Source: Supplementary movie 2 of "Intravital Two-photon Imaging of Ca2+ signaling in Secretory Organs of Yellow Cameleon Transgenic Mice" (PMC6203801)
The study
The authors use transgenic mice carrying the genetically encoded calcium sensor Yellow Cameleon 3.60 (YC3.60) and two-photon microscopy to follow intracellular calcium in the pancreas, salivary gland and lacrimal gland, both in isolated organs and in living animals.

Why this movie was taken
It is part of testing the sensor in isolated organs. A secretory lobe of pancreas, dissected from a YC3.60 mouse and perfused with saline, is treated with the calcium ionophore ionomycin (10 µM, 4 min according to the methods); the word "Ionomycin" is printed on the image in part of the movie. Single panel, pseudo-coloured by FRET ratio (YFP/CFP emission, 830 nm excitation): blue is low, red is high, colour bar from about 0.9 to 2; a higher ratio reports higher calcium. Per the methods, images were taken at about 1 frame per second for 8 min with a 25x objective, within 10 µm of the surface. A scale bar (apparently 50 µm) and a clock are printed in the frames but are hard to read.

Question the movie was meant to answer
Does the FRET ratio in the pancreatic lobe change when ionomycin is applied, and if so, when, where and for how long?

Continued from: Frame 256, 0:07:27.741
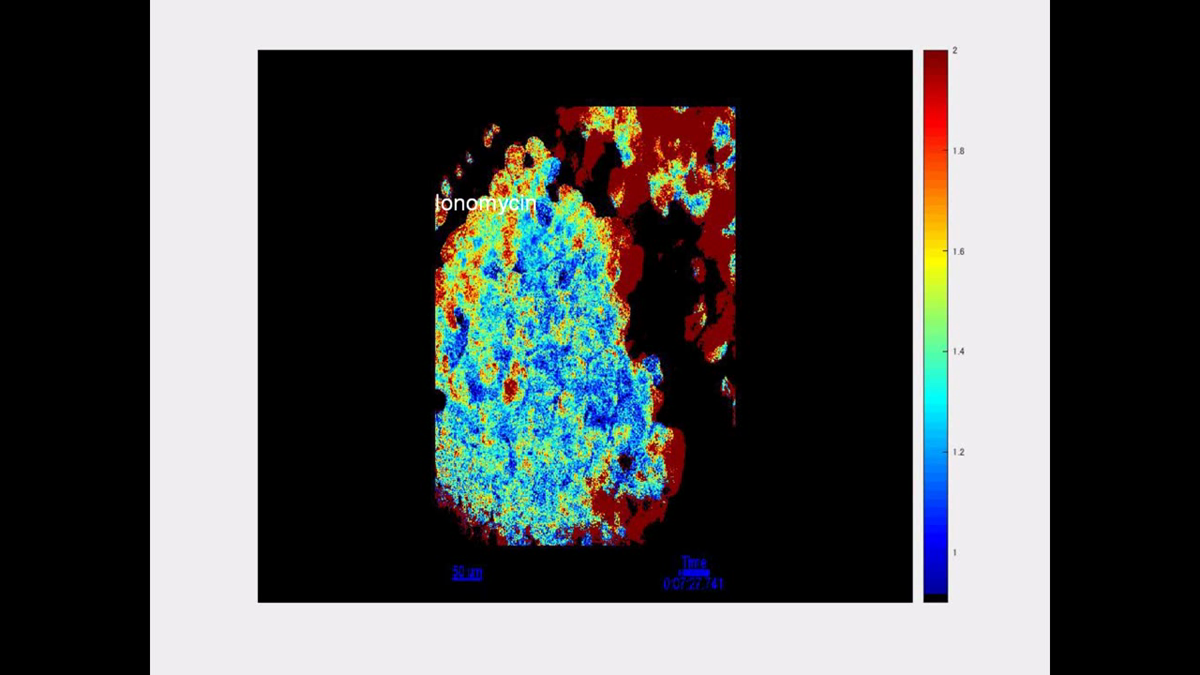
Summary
Pancreatic acinar cells keep cytosolic calcium low with SERCA and plasma-membrane pumps, and receptor-driven rises normally trigger enzyme secretion. Ionomycin bypasses the receptors by carrying calcium across membranes, and YC3.60 reports the resulting load as a higher FRET ratio. Until about 2:17, most of the lobule rested near 0.9–1.0, much of its interior at the display floor. A few isolated spots were already high, and two marginal sites fell back early in the baseline. The ionomycin label appeared at 2:17; the rise was visible by 2:29 and clear by 2:41, largest at exposed edges. By 3:31 the outer free edge averaged about 1.5, with spots to 1.8, and the interior 1.05–1.2. The edge levelled near 1.6; the interior climbed ever more slowly to about 1.2–1.3 by 5:36 and 1.25–1.35 by 7:27, probably because leak and pumping nearly balanced. Acini near the lower neighbouring tissue lagged, and one tip acinus eased, but the lobule did not recover. Sites on the margin facing the neighbouring tissue flared briefly. Two cells that were saturated from the start went dark late. Adjacent tissue was mostly saturated and uninformative, but one low-ratio patch there rose with the lobule.

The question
Yes, the ratio in the lobule rises after ionomycin. Compare 2:17 (label on, still near baseline) with 2:41 and 3:31. The rise is visible within about 12 seconds of the label. Tip and outer-edge acini reach half of their final rise by about 2:45–3:00, the interior by about 3:20–3:45, and the raised ratio lasts about five minutes, to 7:27. The movie answers whether, when and where clearly for the main lobule, but duration only partly: the label is still on and no recovery is seen. Images change only every 12 seconds, the display floor may hide the interior's first rise, the drug's arrival time at the tissue is unknown, the brightest edge spots are clipped, and there is no vehicle control or calibration, so the ratios do not give calcium concentrations.

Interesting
The edge-to-interior gradient outlasts several minutes of exposure (3:31 to 7:27). Surface cells may be leakier after dissection or pump less well, though depth or weak CFP could bias the ratio. I am confident of the pattern, but not its cause. Vary perfusion time, calibrate ratios by depth, and add a dead-cell dye.

Neighbouring acini load unequally, and some patches stay near 0.95–1.2. This could reflect different pumping, or the patches could be vessels, stroma or weakly expressing cells. I am fairly sure of the mosaic, but unsure of the cell types. Label vessels and acinar cells, then inhibit SERCA with thapsigargin.

Marginal sites flare for 12–25 seconds (0:24, 2:29, 2:54, 3:06, 3:43) while the interior rises smoothly. These may be calcium transients, but bright neighbouring tissue moving over the border is possible. Image faster, with z-stacks.

A saturated cell between the tip acini disappears at about 5:36–6:00, and another in the lower neighbouring tissue from about 6:13. Injured cells losing sensor through ruptured membranes would fit, but so would detachment or focus. Small high-ratio fragments also appear beyond the outer free edge. The first is faintly visible by 2:04, before the label, and others emerge from about 4:33 and grow in place. Drift or swelling into view is therefore likelier than blebs shed under calcium overload, though confidence is low. Take z-stacks with a membrane and a viability dye, with and without extracellular calcium.

